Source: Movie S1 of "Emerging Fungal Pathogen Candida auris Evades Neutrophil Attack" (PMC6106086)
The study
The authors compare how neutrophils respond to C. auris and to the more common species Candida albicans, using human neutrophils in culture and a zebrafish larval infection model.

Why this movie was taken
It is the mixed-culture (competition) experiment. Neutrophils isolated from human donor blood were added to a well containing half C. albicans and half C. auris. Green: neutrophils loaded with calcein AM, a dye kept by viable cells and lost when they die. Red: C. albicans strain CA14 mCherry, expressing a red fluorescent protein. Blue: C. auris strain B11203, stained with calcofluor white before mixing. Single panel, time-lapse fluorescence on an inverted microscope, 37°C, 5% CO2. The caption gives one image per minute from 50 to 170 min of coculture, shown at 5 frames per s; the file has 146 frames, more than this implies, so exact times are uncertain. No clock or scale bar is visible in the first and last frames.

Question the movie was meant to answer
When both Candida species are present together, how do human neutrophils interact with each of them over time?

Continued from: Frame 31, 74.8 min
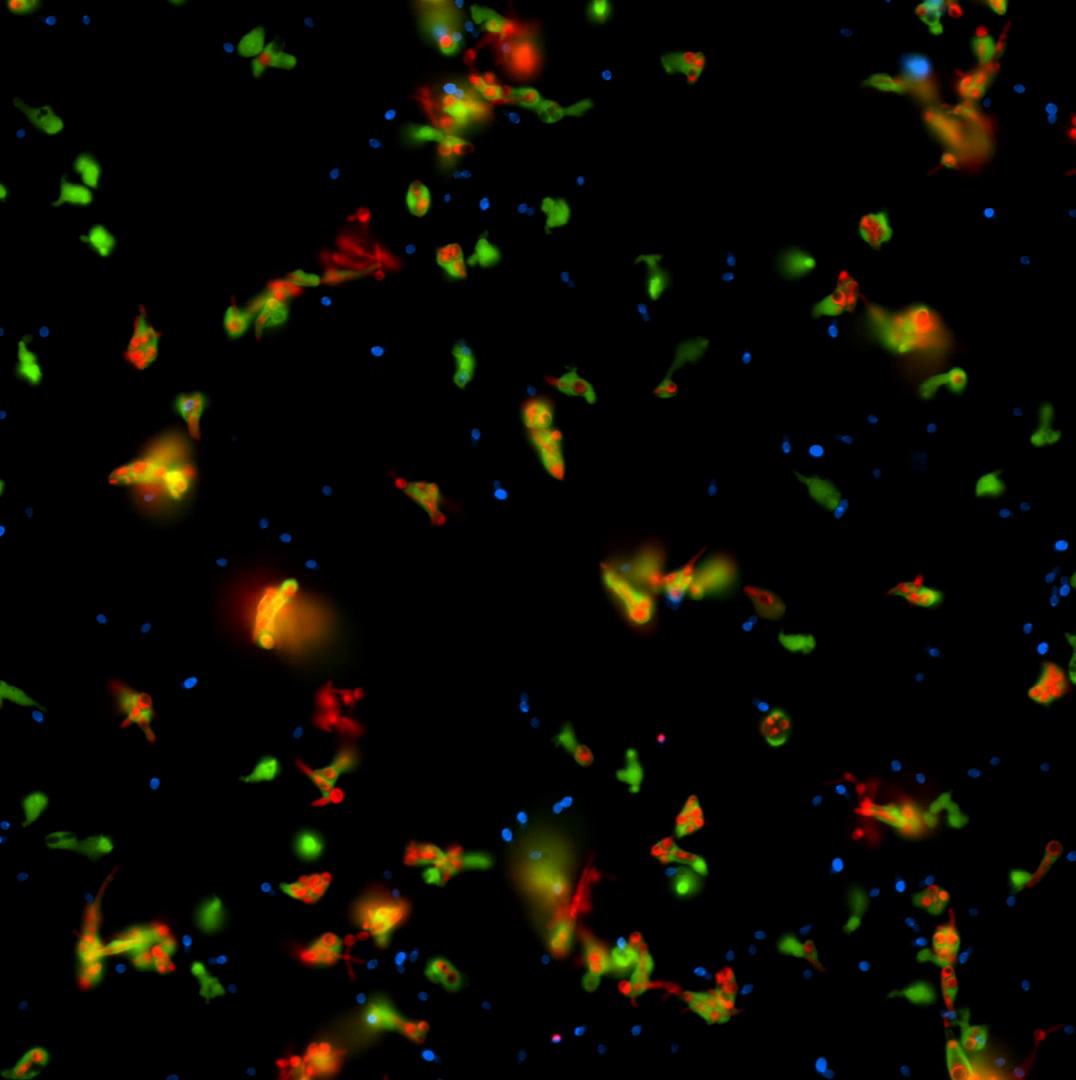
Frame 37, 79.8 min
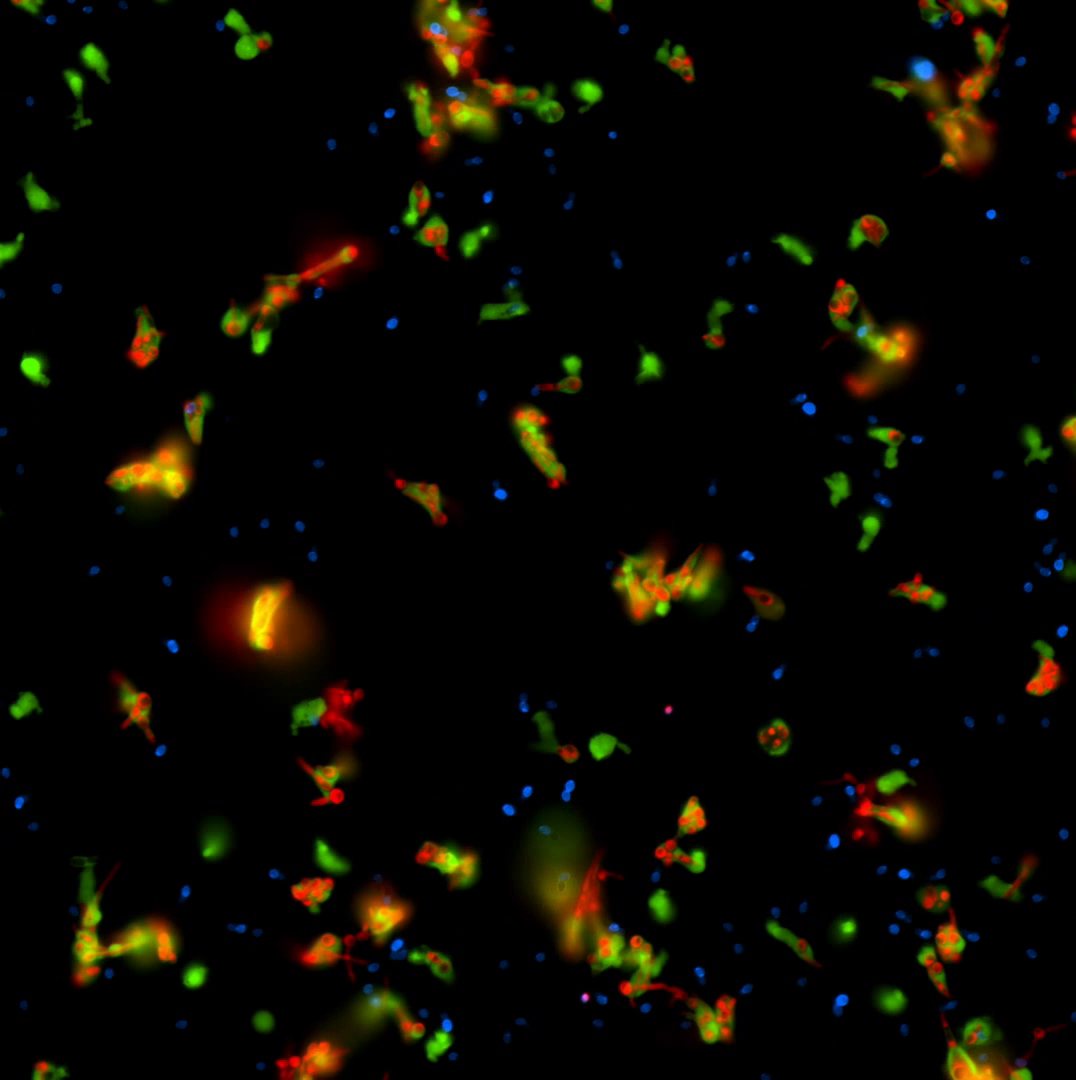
C. auris contact now fails at a later step than finding the yeast. The searcher at the C. auris pair stays against it for about four minutes, and the pair moves sideways with it while nearby free yeasts drift a different way, so the neutrophil was pushing or weakly holding it. It then crawls off without enclosing the pair. A second searcher comes close and turns away. Poor wall recognition, which would not trigger a phagocytic cup, is a probable cause. Another C. auris that overlapped the mid-field cluster slips out beside it, so that one was not captured. Even so, the dual-carrying neutrophil keeps its C. auris.

C. albicans keeps drawing cells. A free neutrophil reaches the group that had stayed exposed, and another moves onto a filamentous clump. The mid-field V folds into a denser mass, probably through traction by its neutrophils. One C. albicans carrier leaves a cluster with its yeast aboard. Calcein is still widely retained.

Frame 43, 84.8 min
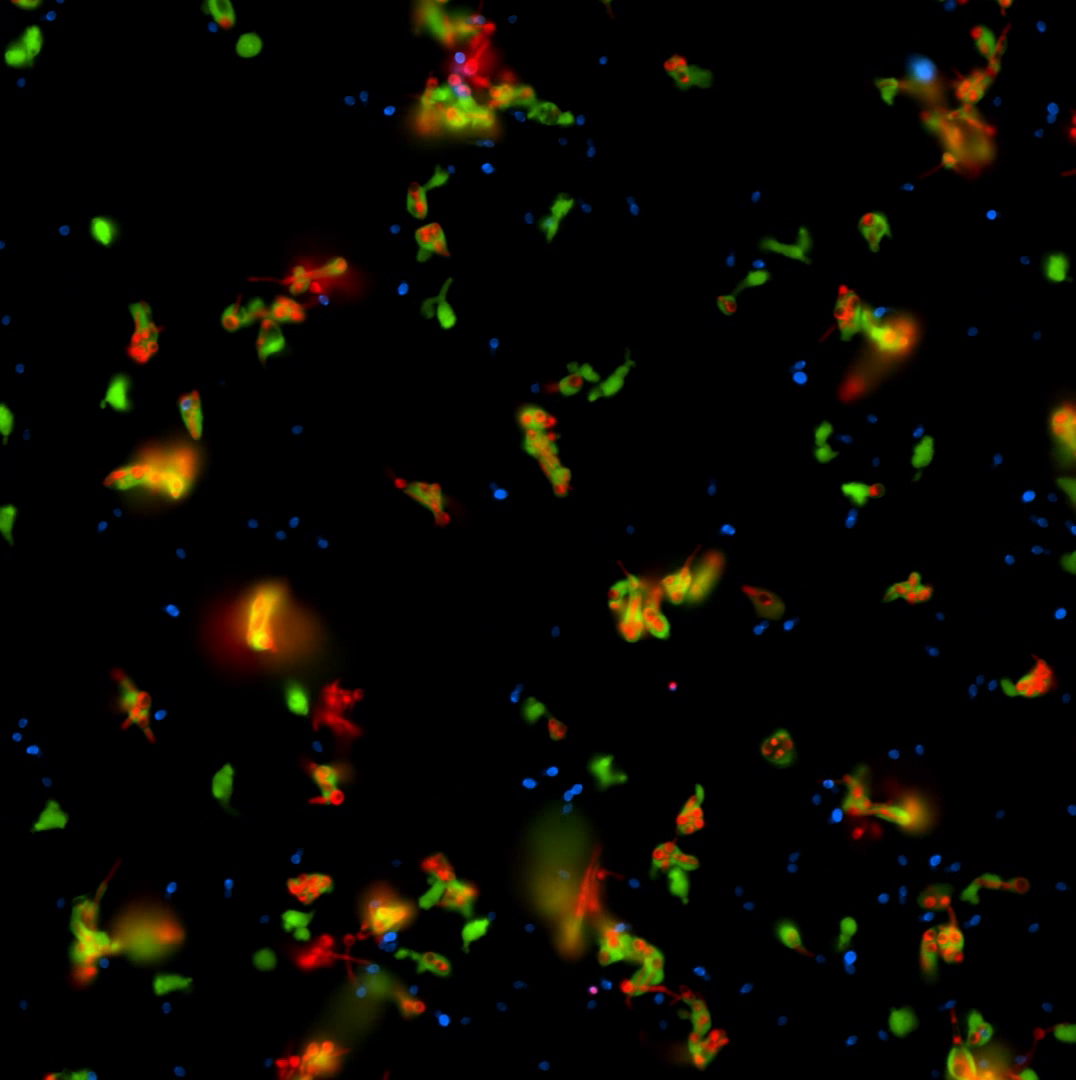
Neutrophils keep committing to C. albicans, and some appear to be dying there. A loaded neutrophil in a filamentous group near the foot of the field keeps its calcein until the last minute of this interval, then loses it while its fungi stay put. That abrupt loss again suggests membrane rupture, whether through hyphal damage or a lytic neutrophil response. Part of the upper clump also becomes calcein-poor, although neutrophils shifting toward its lower side could contribute.

Contact with the exposed C. albicans group at right now turns into spreading: the neutrophil beside it moves over the fungi, covering much of them. Recruitment elsewhere is less committed. One searcher works around a loaded cluster, while another stays beside exposed filaments without spreading over them.

A searcher touches a C. albicans carrier for a couple of minutes, leaves, and passes beside several C. auris without gathering them. Failure to engage therefore still looks more limiting than failure to meet, though the dual-carrying neutrophil retains its C. auris. Most neutrophils still retain calcein.

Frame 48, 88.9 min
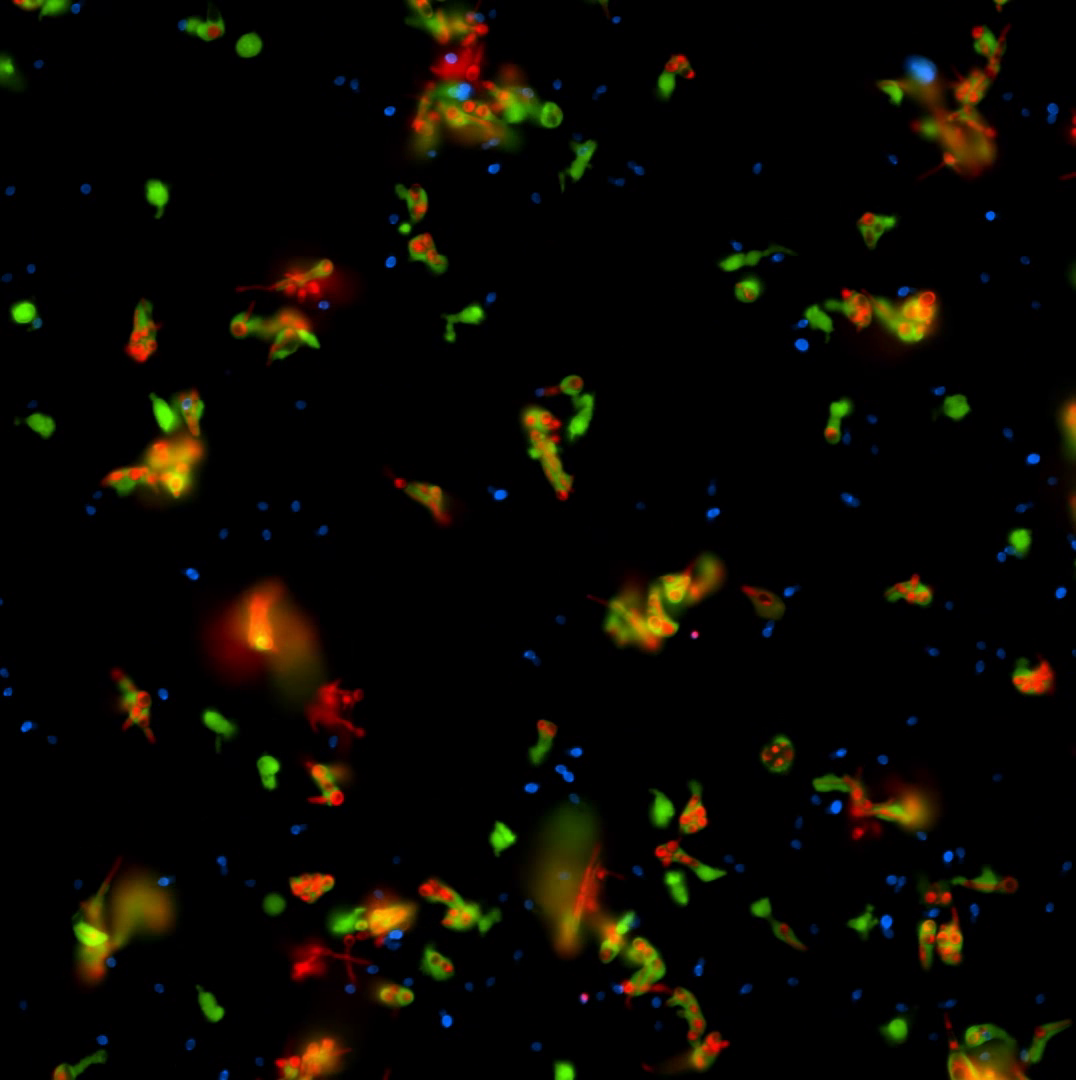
Neutrophils are gathering C. albicans into tighter packages, while contact with the fungus still does not guarantee commitment. The raised, loaded cluster in the upper right half loses its out-of-focus arm within about two minutes and settles into a compact mass near the substrate; pulling by its attached neutrophils is the likely cause, though the arm could simply have tipped over. A searcher crawls several cell lengths toward this cluster and ends between its edge and two C. auris, enclosing neither yeast. By contrast, the neutrophil beside the exposed C. albicans filaments at lower left abandons them, so this species can be refused too, perhaps when filaments offer no easy place to grip.

A carrier migrates with one C. albicans trailing at its rear, leaving a nearby C. auris behind. The dual-carrying neutrophil still holds its C. auris as a searcher joins it. A neutrophil wrapped along the large, raised C. albicans clump loses more than half of its calcein signal between 88.1 and 88.9 min, while the mCherry of the fungi under it keeps its brightness and outline. Lysis is therefore likelier than movement out of focus; a calcein-bright cell persists at the foot of the clump.

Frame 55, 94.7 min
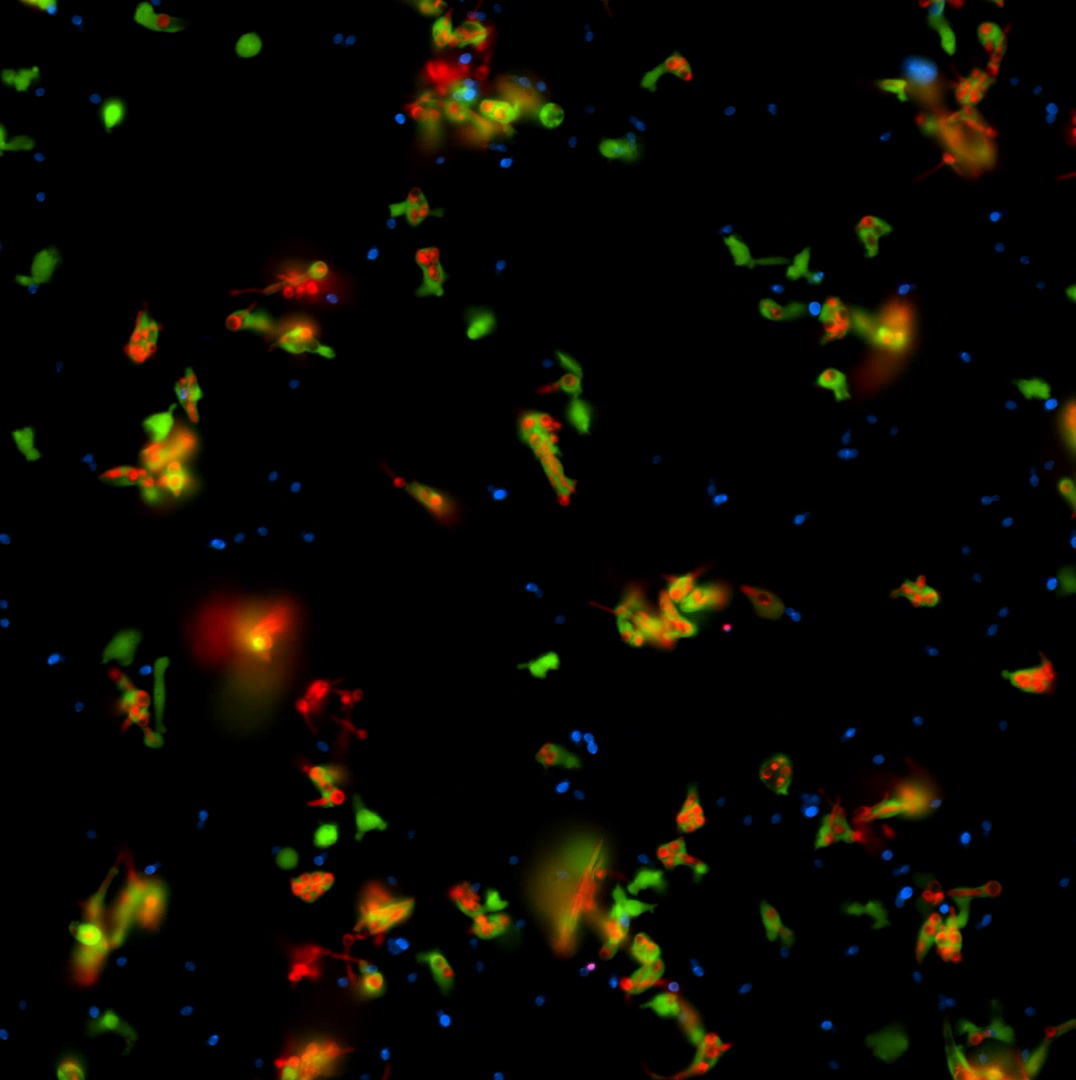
Free neutrophils are moving between C. albicans targets rather than staying at the first one they reach. Two that had lain beside loaded cells each crawl about two cell lengths toward the filamentous column near the foot of the field; one reaches the loaded cells at its base, and the other stops roughly one cell length short. Such convergence fits a shared attractant, from fungus or from engaged neutrophils, though two independent paths could also meet. Another recruit stretches alongside a C. albicans-loaded cell at left. By contrast, one neutrophil leaves a loaded cluster, and exposed filaments nearby stay uncovered.

A searcher pauses beside a C. albicans carrier next to several C. auris, then crawls on with neither prey, another encounter without capture. The dual-carrying neutrophil still keeps its C. auris.

The mid-field cluster becomes more compact, but the upper-right one again extends an out-of-focus arm, so the settling I described there was temporary. Calcein shows no clear new loss.

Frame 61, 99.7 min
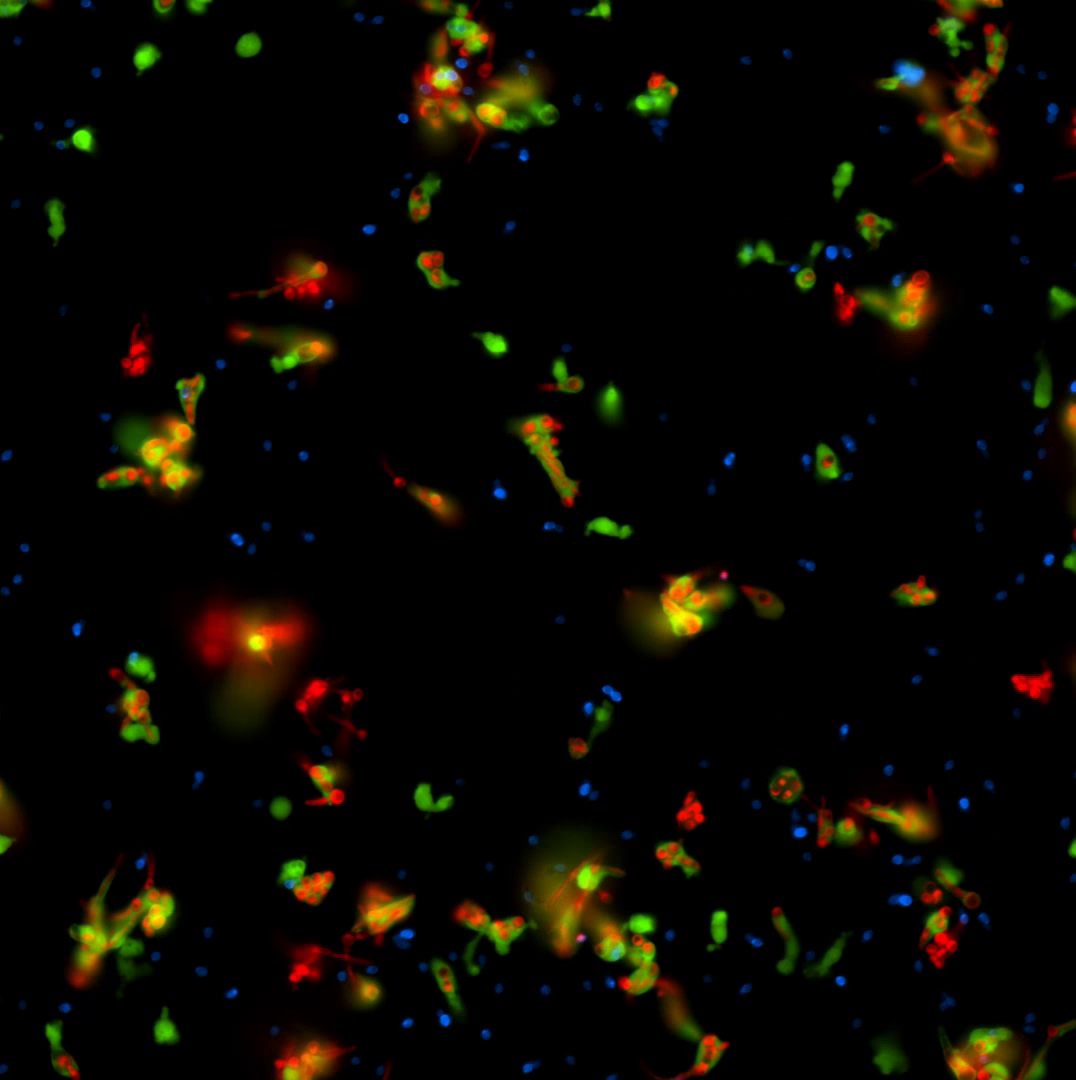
Several neutrophils packed with C. albicans lose viability almost together, the clearest burst of death so far. One in the lower-right group loses its calcein by 95.5 min, and at least four more, widely separated, lose theirs between 98.0 and 99.7 min. Their yeasts stay clustered where the neutrophil had been, so membrane rupture fits better than the cell crawling off. All held multiple C. albicans, while most single-yeast carriers and unladen searchers remain calcein-positive and motile, so heavy fungal load probably raises the risk. Candidalysin or hyphal damage, NETosis and other lytic death cannot be separated here.

The survivors keep working. The mid-field cluster's left side swings out of focus, probably lifting, while the upper-right arm returns toward the substrate. One C. albicans carrier extends its front to drifting C. auris, with its cargo at the rear, but does not clearly enclose them. A searcher's edge overlaps a C. auris yeast in the last frame only, which could be contact or the start of capture, and the dual-carrying neutrophil keeps its own. Most C. auris remain free.

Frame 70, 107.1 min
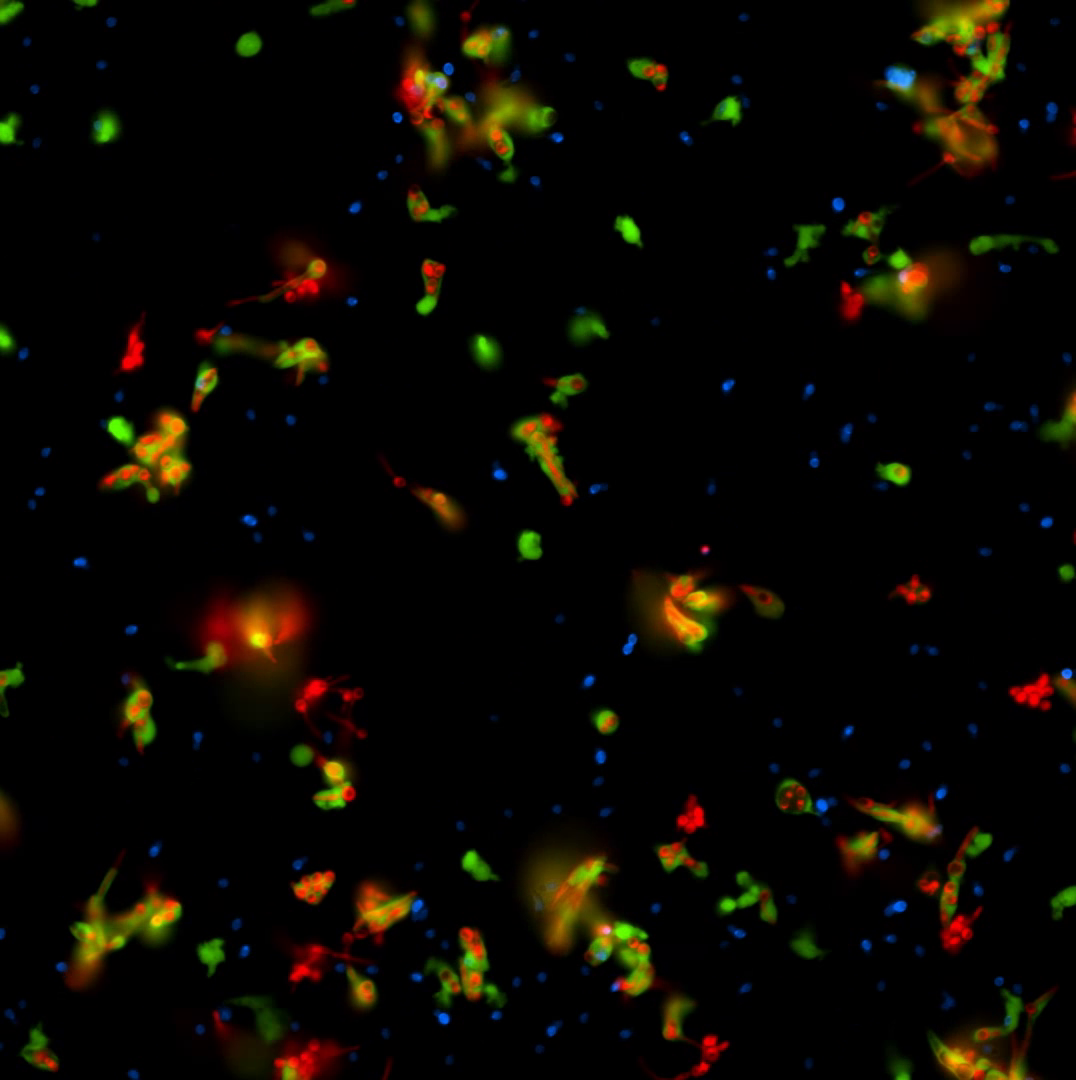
A C. albicans carrier that had stretched its front toward C. auris gives up on them: over about four minutes the protrusion retracts, and the neutrophil rounds up around its own C. albicans, leaving the neighbouring C. auris free. A likely reading is that contact without firm receptor engagement did not sustain the protrusion. A second carrier crawls about two cell lengths; it leaves one neighbouring C. auris behind, while another stays against its edge and shifts with it without being enclosed, so weak attachment or pushing is possible. The searcher that had overlapped a C. auris leaves it within a minute. The dual-carrying neutrophil at left still appears to hold its C. auris.

Neutrophils are redistributing among C. albicans targets. One leaves a tightly packed yeast cluster, reaches a filamentous group nearby and spreads along its lower side. Another comes into focus beside the raised clump near the foot of the field and crawls away, probably having climbed down from it.

Death continues: at least three C. albicans-packed neutrophils lose calcein, two of them at about 104 min, their yeasts staying in place, while searchers remain viable.

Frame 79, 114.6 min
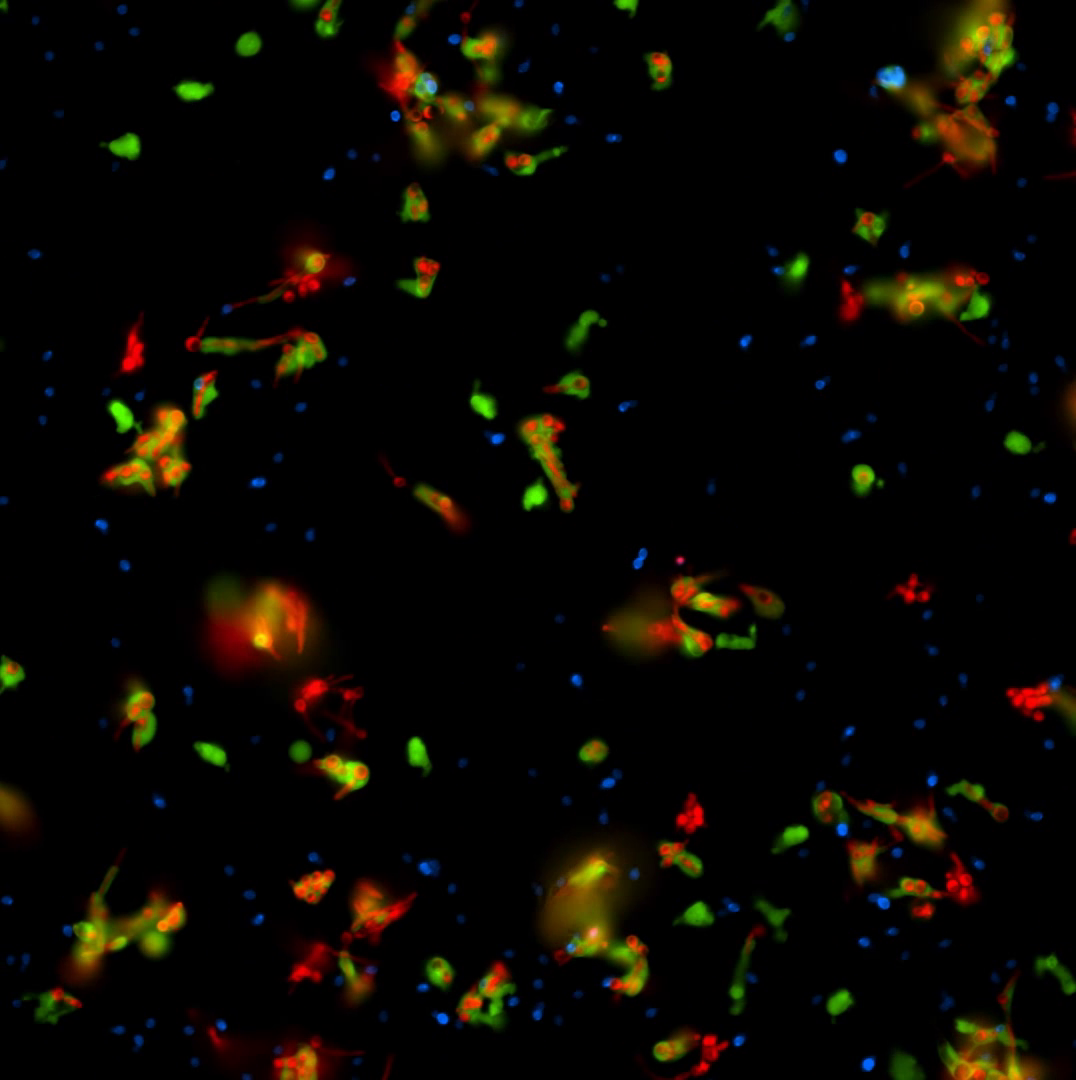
A C. albicans carrier shows C. auris contact failing again, and in full. The rounded neutrophil in lower mid-field, with at least two C. albicans aboard, extends a protrusion to a nearby C. auris, reaches it at about 112 min and seems to nudge it. Within about three minutes of its start the protrusion has retracted and the cell is round again, leaving the yeast free. This repeats the earlier withdrawal, so reaching C. auris is not the obstacle; a contact that fails to trigger a phagocytic cup is a probable one. Other C. auris remain mostly loose.

C. albicans still holds its visitors. A free neutrophil reaches the mid-field cluster and stays at its edge for about five minutes. That cluster then abruptly splays, one arm tipping out of focus, while the upper-right mass settles flat; attached cells are probably pulling. Another carrier stretches forward with its C. albicans trailing at the rear.

One neutrophil on a filamentous group near the foot of the field loses calcein in the last two minutes, its fungi staying put, so deaths continue singly while searchers remain viable.

